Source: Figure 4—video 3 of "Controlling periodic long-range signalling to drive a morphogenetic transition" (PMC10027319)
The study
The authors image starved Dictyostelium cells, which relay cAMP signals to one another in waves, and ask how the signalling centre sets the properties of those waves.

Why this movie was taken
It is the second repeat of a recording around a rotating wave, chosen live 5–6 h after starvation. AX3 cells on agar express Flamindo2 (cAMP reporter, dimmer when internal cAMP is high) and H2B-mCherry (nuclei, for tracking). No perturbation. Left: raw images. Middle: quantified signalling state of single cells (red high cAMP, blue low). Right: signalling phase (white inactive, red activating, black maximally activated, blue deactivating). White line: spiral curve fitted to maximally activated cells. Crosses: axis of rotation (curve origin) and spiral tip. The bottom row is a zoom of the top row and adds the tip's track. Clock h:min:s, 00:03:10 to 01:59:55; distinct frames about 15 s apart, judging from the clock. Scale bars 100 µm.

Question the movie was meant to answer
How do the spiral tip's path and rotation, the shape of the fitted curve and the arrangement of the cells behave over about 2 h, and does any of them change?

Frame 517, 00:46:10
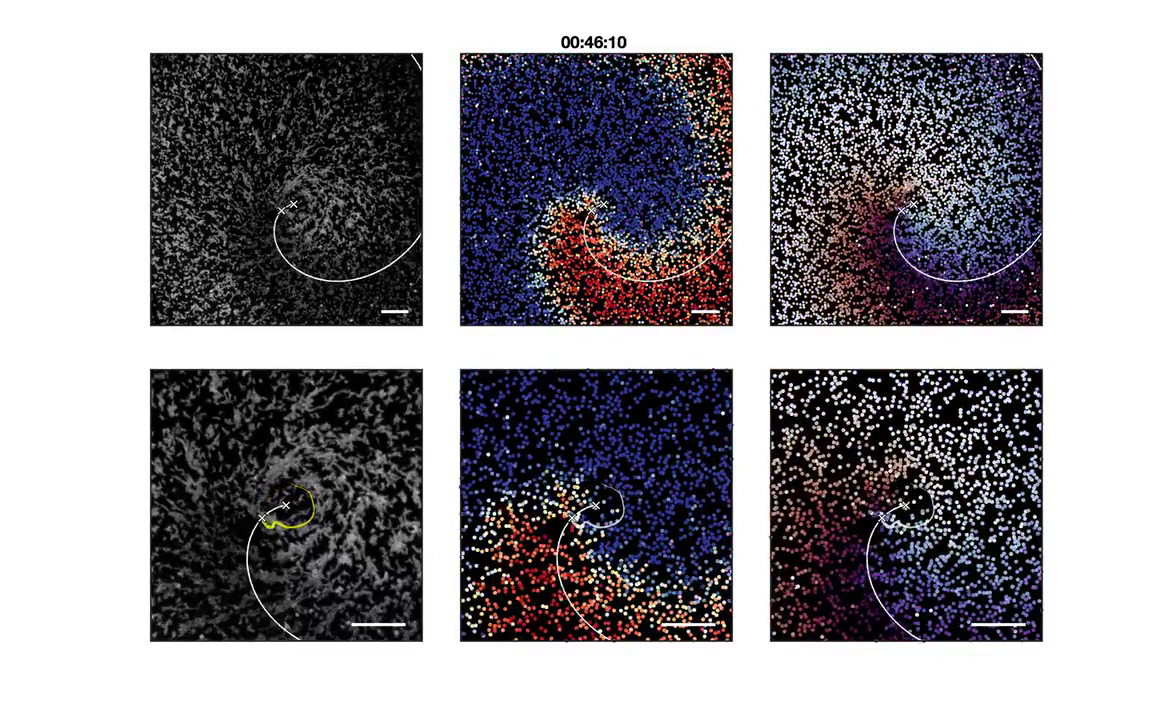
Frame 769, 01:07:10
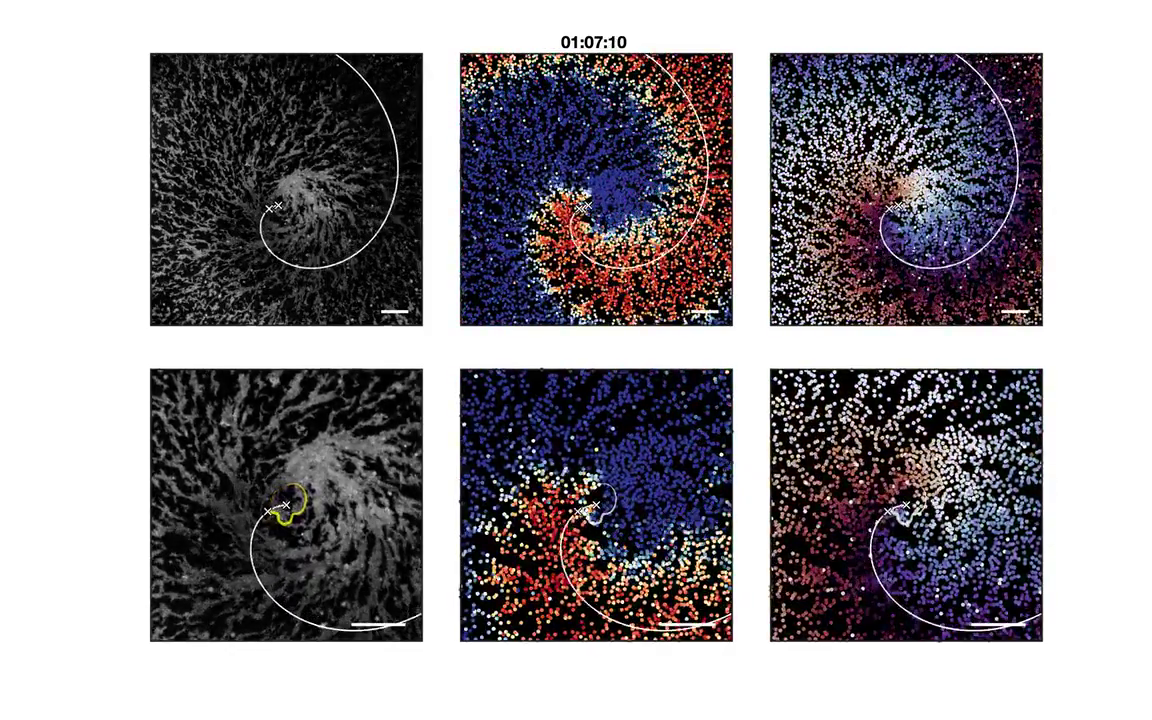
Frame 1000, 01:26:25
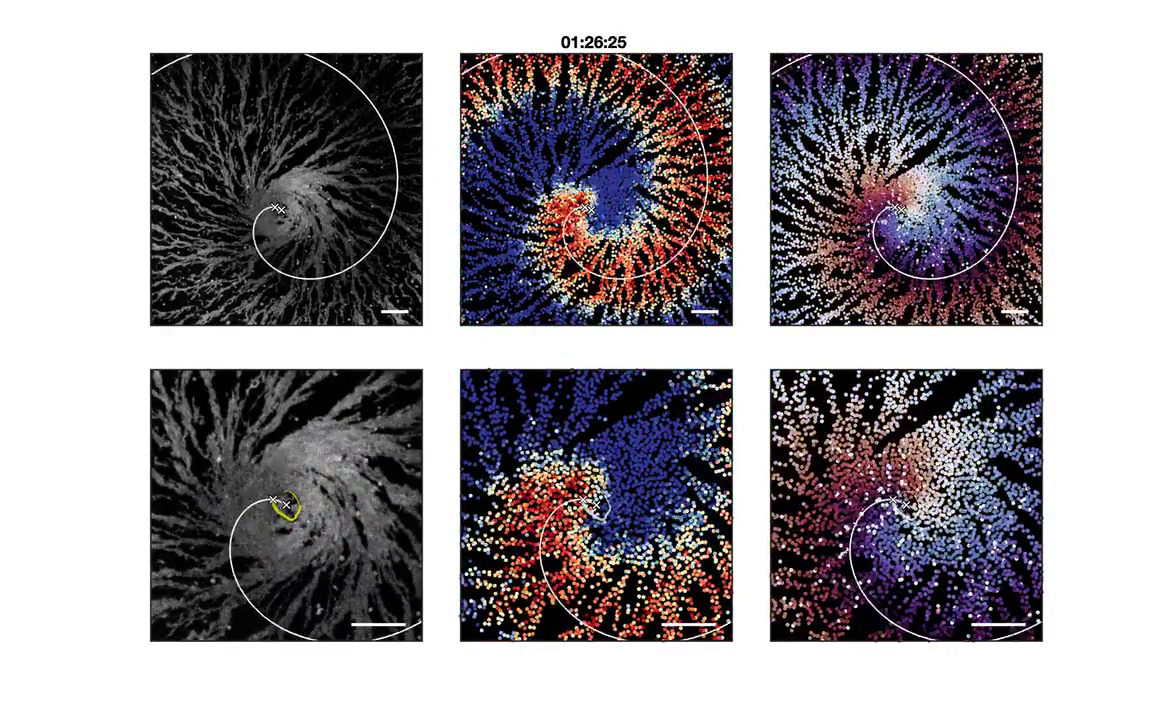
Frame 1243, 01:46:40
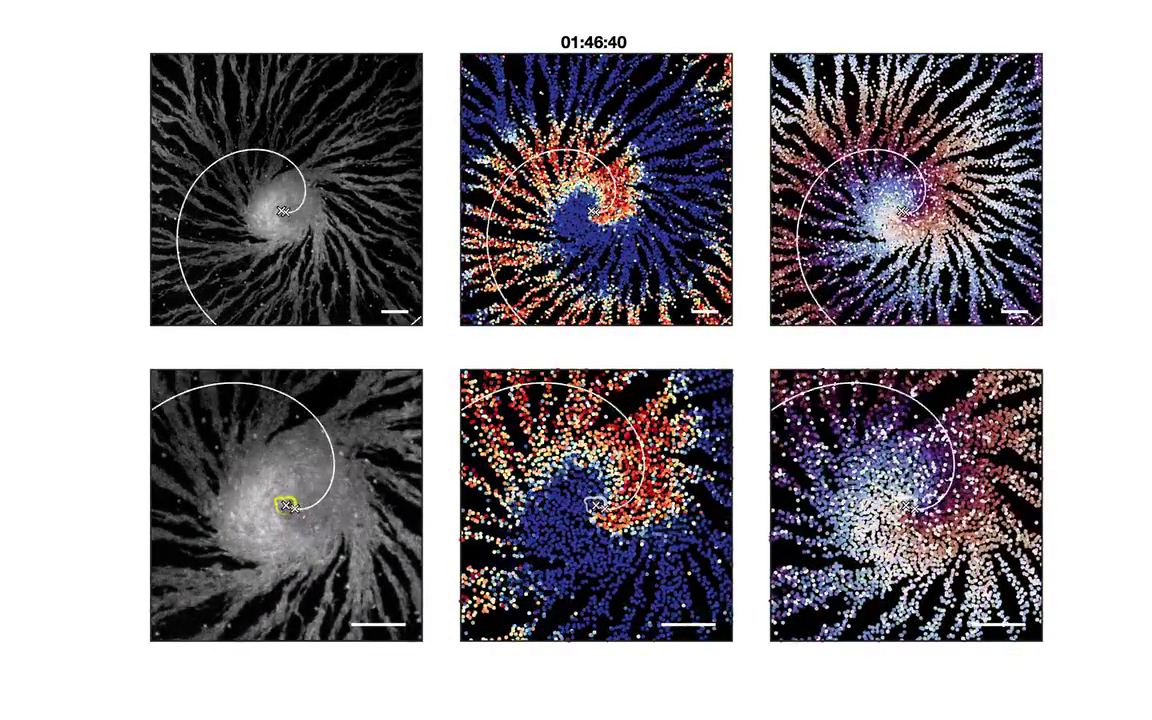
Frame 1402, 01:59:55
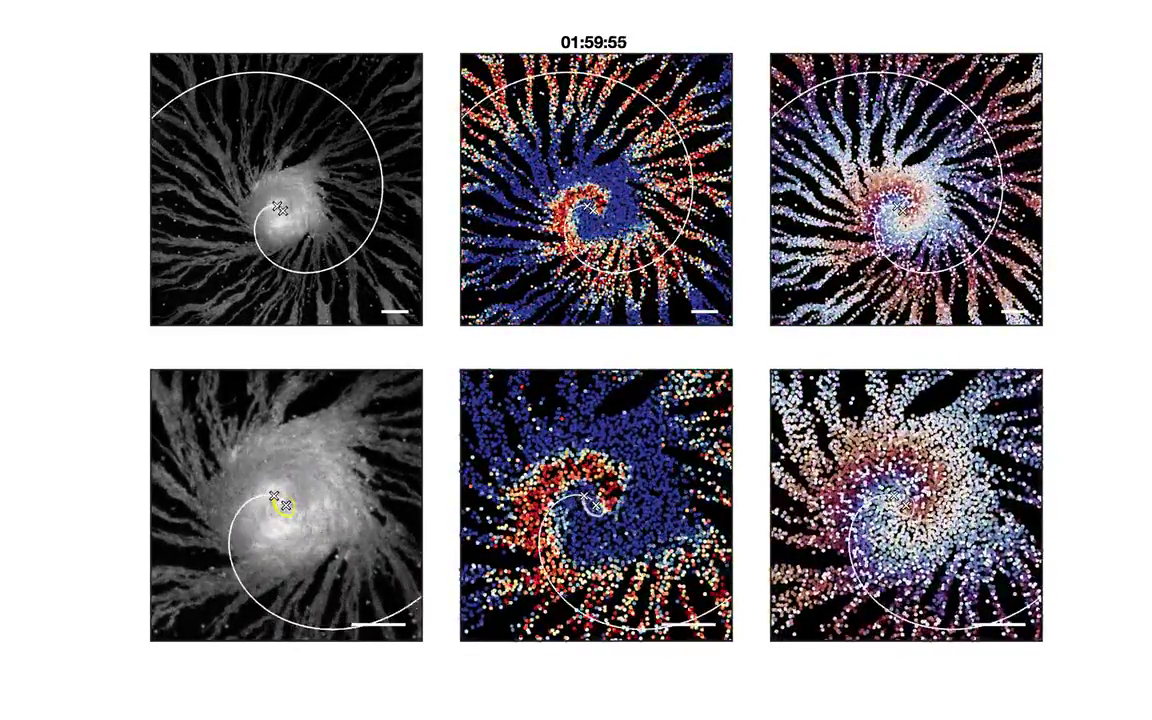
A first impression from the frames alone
The aggregate splits into two rhythms: the central mass fires faster than the streams it should be driving. Seen: in the last ten minutes the high-cAMP arm inside the mass narrows, curls almost to the axis and runs ahead of the fitted crest, and the last bands in the kymograph tilt more. The notes measured about 3.5 min per cycle inside and 3.7–3.8 min outside, with about 50° of accumulated lead. A steady spiral has one period everywhere, so this is either a transient in which each new cycle has not yet reached the streams, or the start of conduction failure at the mass edge. Inference: if the mismatch lasts, phase must keep winding up until the streams speed up or a wave is dropped.

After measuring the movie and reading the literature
Aggregate centre outpaces streams as waves slow
In the last 10 minutes the rotating cAMP wave turns about 5–9% faster inside the central cell mass than in the streams, because the centre is still speeding up while each wave takes longer to cross the mass; no wave is seen to be lost.

Starving Dictyostelium cells gather under a rotating cAMP wave. The first reader thought that late in this recording the dense centre beats faster than the streams. It does. Between 110 and 120 min the wave passes a fixed point within about 70 µm of the axis every 3.45 min, but every 3.7–3.8 min in the streams; twenty minutes earlier all radii agreed to within 0.08 min. Raw fluorescence, displaced centres and patches that need no axis agree. The arm in the mass also narrows and leads the drawn spiral by 61–109°, partly because one curve is fitted to a wave now wound tighter inside than outside.

Two limits come first. This movie stops before the gap closes, so whether it closes here is unknown. And nothing was perturbed, so causes are inferred.

The two zones are not independent clocks: ring by ring, each wave can be followed outward and none is lost. A fixed travel delay is not enough, because the same pair of waves is 3.57 min apart at 37–67 µm and about 3.8 min apart at 360–445 µm. Later waves take longer to leave. Radial speed over 40–130 µm falls from 128 to 63 µm/min.

The gap, about 0.3 min, appears in 3 of 3 unblocked spirals. In Figure 4—video 1 it comes only after a spell with no gap while the core slowed. In Figure 4—video 2 it comes earlier and closes by 110–120 min; Figure 10—video 1 shows the same but is probably the same recording. One aggregate with its core held open by agarose shows little gap.

The source paper reports a core that accelerates and waves that slow as their period shortens. Its dispersion fit, driven by the measured core, gives 3.80 min at 445 µm in video 1 (observed 3.81) and 3.68 here (observed 3.80), but falls short nearer the mass in both and fails in video 2. At fixed period the mass still slowed in 3 of 3 spirals, by 9–21% per 10 min, though only at about 2 standard errors here. In video 2 the streams slowed too. Cell drift looks far too small to explain it, although my flow estimate is rough.

So the gap is real, repeatable and mostly the expected result of an accelerating source in a slowing medium. What remains new, against the parts of the paper I read and saw, is that core and stream periods differ for about 10–20 min although the paper treats them as conserved, and that the mass slows waves beyond what period predicts. I found no sign of conduction failure. Single-cell intervals by radius, followed past 2 h, would settle it.

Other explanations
1. Conduction failure starting at the mass edge (about 7%). For: widening lag. Against: every wave is followed outward in 3 of 3; speed falls across the mass, not at an edge; the gap closed without lost beats in video 2. A dropped wave after this movie ends cannot be excluded.
2. Fixed travel delay alone, or pure dispersion with an unchanging medium (about 10% together). A fixed delay predicts equal intervals for the same wave at every radius; observed difference about 0.24 min of the 0.33 min gap. Pure dispersion: see above.
3. Phase-assignment or axis artefact (about 4%). Raw fluorescence, shifted centres and axis-free patches agree. The outermost raw rings are too noisy to help.
4. Moving cells (about 4%). Periods are taken at fixed places, so no Doppler shift. Image correlation of the raw panel gave mean cell drift of 0.5–1.5 µm/min in the mass; a synthetic shift was recovered with a different routine, so this estimate is weakly validated and may be low. Even the paper's peak of about 7 µm/min (Figure 2) is far below the loss of about 65 µm/min.
5. Curve misfit: explains much of the lead over the white line, but not the period gap, which does not use it.

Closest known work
Nearest: PMC10027319 (source, opened). Same recordings, core acceleration, period–speed dispersion. Left as new: the simultaneous core–stream gap in 3 of 3 spirals and slowing of the mass at fixed period.
PMC6345914 (opened by passages): Flamindo2 periods 5.62 min early, 2.47 loose mound, 4.70 tight mound; compares stages, not radius at one time.
PMC6478855 (opened by passages): period falling to 2–3 min late in aggregation, about 200 µm/min in slugs; no simultaneous gap in the passages.
PMC4935945 (abstract only): wave block and Wenckebach-type block in cardiac media; a lead for rival 1.
PMC6408547 (abstract only): oscillation frequency depends on density in a model; separate centres, not one spiral.
Seven searches found no closer report; older optical-density papers may lie outside this collection.

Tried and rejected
- Frequency-lag analysis across radii: implausible jumping lags in two movies; not used. In video 1 the lag rose smoothly from 0 to 2.5 min, close to ordinary travel time, which speaks against a very slow period front and against pure dispersion.
- First dispersion model had an end-smoothing error (3.78 against 3.64 at its own input); corrected.
- Raw stream periods beyond 240 µm, and video 2 raw streams: too noisy.
- The 0–15 µm ring lies inside the tip path; early speeds from 40 µm are unreliable for the same reason, so the fixed-period test starts at 70 µm.
- Video 2 streams also slowed (about 160 to 120 µm/min), so slowing is not confined to the mass there.
- Figure 10 beyond 2 h is fragmented; not interpreted.
- Single-cell intervals could not be extracted: the movie gives plotted dots, not tracks.

